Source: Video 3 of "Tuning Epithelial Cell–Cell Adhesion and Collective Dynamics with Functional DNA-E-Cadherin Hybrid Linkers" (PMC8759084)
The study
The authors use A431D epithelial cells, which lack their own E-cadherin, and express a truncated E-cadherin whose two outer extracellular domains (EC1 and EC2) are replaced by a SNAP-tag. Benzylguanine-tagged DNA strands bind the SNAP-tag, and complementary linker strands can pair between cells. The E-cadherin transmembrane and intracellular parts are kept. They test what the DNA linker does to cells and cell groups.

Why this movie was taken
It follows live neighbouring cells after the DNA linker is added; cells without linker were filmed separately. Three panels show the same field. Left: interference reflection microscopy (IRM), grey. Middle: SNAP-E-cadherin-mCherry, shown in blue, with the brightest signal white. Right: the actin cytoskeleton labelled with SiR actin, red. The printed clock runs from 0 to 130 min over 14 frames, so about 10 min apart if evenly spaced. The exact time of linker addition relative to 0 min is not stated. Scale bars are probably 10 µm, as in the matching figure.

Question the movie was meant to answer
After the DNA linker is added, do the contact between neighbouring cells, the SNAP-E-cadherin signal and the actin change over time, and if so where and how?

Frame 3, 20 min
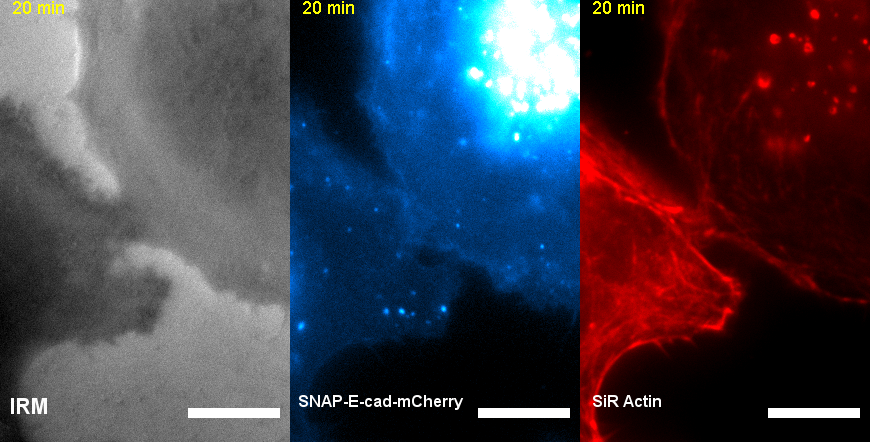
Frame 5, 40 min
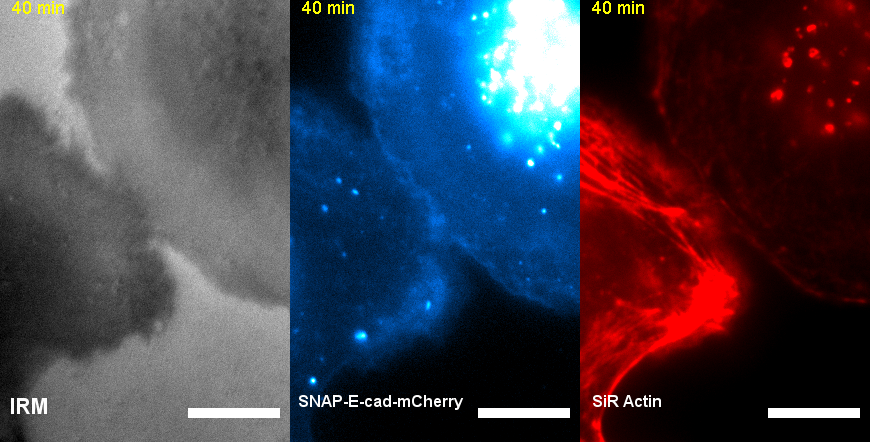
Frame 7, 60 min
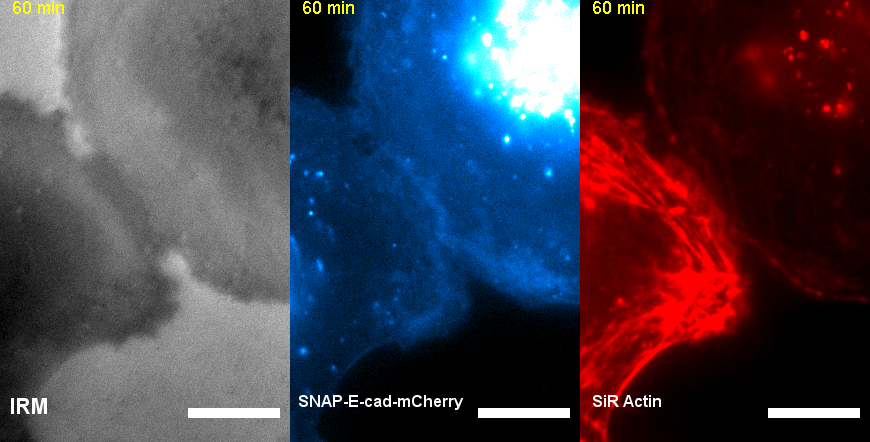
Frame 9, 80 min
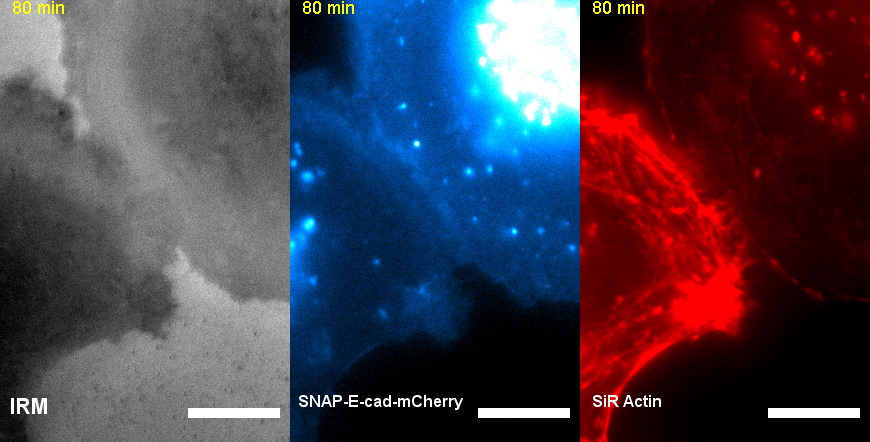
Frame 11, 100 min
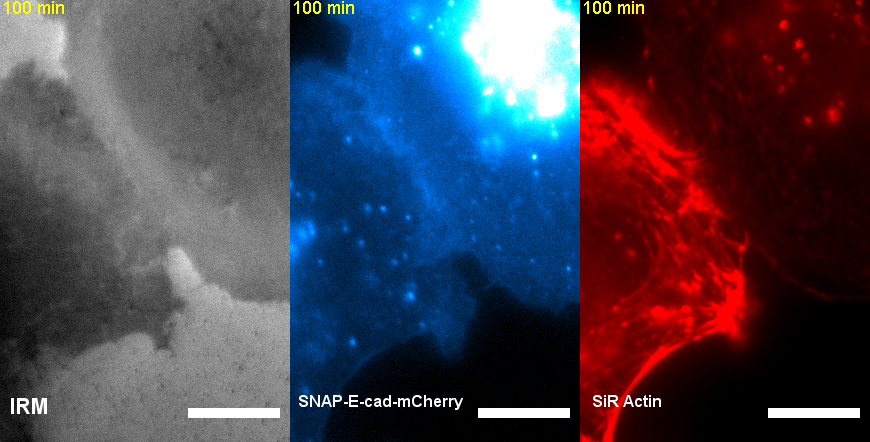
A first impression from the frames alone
Actin responds strongly on one side of the contact only. Seen: the smaller cell builds bundles, a dense front and margin-parallel actin beside the contact, while the larger cell never builds a matching belt. Known: a cadherin-like bond with intact tails should offer catenin-actin coupling to both partners. Inference: the bond may be mechanically asymmetric, with one contractile cell pulling on a passive one, or coupling may depend on each cell's tension, thickness or receptor level. The larger cell has more SNAP-E-cadherin signal yet responds less, so receptor amount alone does not predict the response. Unequal SiR-actin uptake, visible already at 0 min, and ordinary migration of the smaller cell are alternatives.

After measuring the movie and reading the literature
One brighter cell reorganises its actin more
In the one filmed pair of touching cells, one cell's actin was already about 3.7 times brighter in the first frame and stayed so; over time it became more bundled and densest at its free tip beside the contact, while no matching belt was detected in the other cell.

This rests on one pair of cells. The tests that would show cause, a linker-free actin movie, a genetic actin reporter, myosin or force, and more pairs, cannot be run: the linker-free panel has no actin and 0 of 3 other movies has an actin channel.

What is seen: the smaller cell starts with an even actin network and filopodia, then shows bundles near its margin and a very dense front; the larger cell keeps a thin free rim and fine fibres and no belt is detected. Whole-image brightness jumps at 50 and 90 min affect both cells, so I used ratios within frames. The smaller cell's facing margin is brighter than the larger cell in 14 of 14 frames, but by 3.66 times already at 0 min and 3.46 +/- 0.32 times from 60 to 130 min. The side difference does not grow. Instead the smaller cell's interior dims relative to the larger cell (3.14 early, 2.12 late) and its front lobe brightens (3.14 to 5.22). The lobe faces empty substrate and is 23-77% saturated after 30 min. Much of the striking build-up lies beside the contact.

Against this reading, margin actin rises against the cell's own interior (0.97 to 1.80), up to 19% saturation there could hide growth, and the early margin window includes edge not yet touching. Fibre alignment in the smaller cell fluctuates rather than rising steadily (0.49 at start, 0.33-0.69 later).

In the larger cell near/far actin is 1.11 early and 1.16 late, although its free rims are detectable at 1.6-2.3 times interior through 60 min. Glare limits sensitivity and the rims weaken later. The old rim line fades along the contact, but the lower free rim weakens too, and fibre alignment changes equally far away. A contact response there is neither shown nor excluded. The receptor argument is weak: beside the junction SNAP-E-cadherin is similar on both sides.

The paper prints this sequence as Figure 2D and says 'actin remodeling', without discussing sides. Fixed phalloidin fields look uneven with linker and with full-length E-cadherin, by eye, one field each.

Unequal actomyosin across cadherin junctions is known in endothelium, and epithelial doublet responses depend on geometry. The best account, inferred, is a standing difference in actin signal plus protrusion and bundling of one cell. Unequal pulling remains possible and untested.

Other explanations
1. Unequal pulling: the bond engages both cells but only the more contractile one assembles bundles. For: bundles on one side in 1 of 1 pair; fixed linker field Fig 3F looks stronger on one side (by eye, 1 field). Against or untested: no myosin or force data; lobe gain is at a free edge; alignment of the smaller cell's fibres does not rise steadily; full-length E-cadherin Fig 3B also looks uneven (by eye, 1 field), so it would not be linker-specific. About 20%; compatible with the best explanation.
2. Receptor level or coupling. The larger cell's extra mCherry is largely perinuclear; beside the contact the sides are close (55 vs 61 early, 68.5 vs 71.3 late). 'More receptor, less response' is not established at the junction, and widefield blur prevents assigning signal to a side. About 5-10%.
3. Purely optical (thickness, overlap, display scaling, saturation). For: widefield, glare, clipping, brightness jumps. Against: separate bundles are resolved and interior and lobe change oppositely in the same frames. About 5% as the whole story; it inflates the contrast.
4. The larger cell actively dissolves its rim at the contact. For: rim line fades at 2 of 4 kymograph positions by about 40 min and later at the other 2 (by eye). Against: its free lower rim also weakens, and glare masks faint lines. Unresolved.

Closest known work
Nearest opened: PMC4947187: unbalanced actomyosin across cadherin junctions in endothelium; at the junctions studied phospho-myosin averages 2.46-fold higher on one side, and junctions move towards the pulling cell. Same: a cadherin junction with unequal actomyosin sides. Differs: VE-cadherin, many junctions, myosin measured. Left as new here: only that a similar-looking imbalance occurs in 1 pair of DNA-linked A431D cells, without shown cause.
PMC10511242 (opened): epithelial doublets with one optogenetically contracted cell; the receiver generally responds actively but relaxes in one geometry. Same: unequal partners, geometry dependence. Differs: imposed contraction, native junction.
PMC2779654 (opened): nontransformed epithelial cells have marginal bundles, and contacts expand laterally with a tangential GFP-E-cadherin line. Same: contact expansion. Differs: no sidedness in the passages read.
PMC9892004 (opened): synthetic adhesion molecules; E-cadherin tail gives expansive spreading with dense cortical actin; unlike tails can give asymmetric interfaces. Differs: here both cells carry the same tail.
PMC7140442 (opened), PMC6756789 (opened): actin and myosin at epithelial junctions; no one-sided response in the passages read.
PMC8759084: source paper, opened.
PMC4457789 (not opened; abstract opening): each junction bears opposed stresses independently generated by its two cells.

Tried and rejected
A larger-cell belt hidden by display range: log scaling and kymographs show fine fibres and fading of the old rim, no new belt. Belt search after glare subtraction: no enrichment, but glare probably over-subtracted. Rim contrast in a check was unstable between frames (0.5-2.4) because edge finding failed; replaced by fixed windows in a check. Larger-cell fibre alignment as a contact response: rejected, far fibres change equally and the glare control drifts. Smaller-cell alignment as a steady gain: rejected, 0.49 at 0 min and fluctuating later. Absolute intensity over time: rejected because of jumps at 50 and 90 min. Automatic contact lengths not used, since free edges were miscounted as contact.

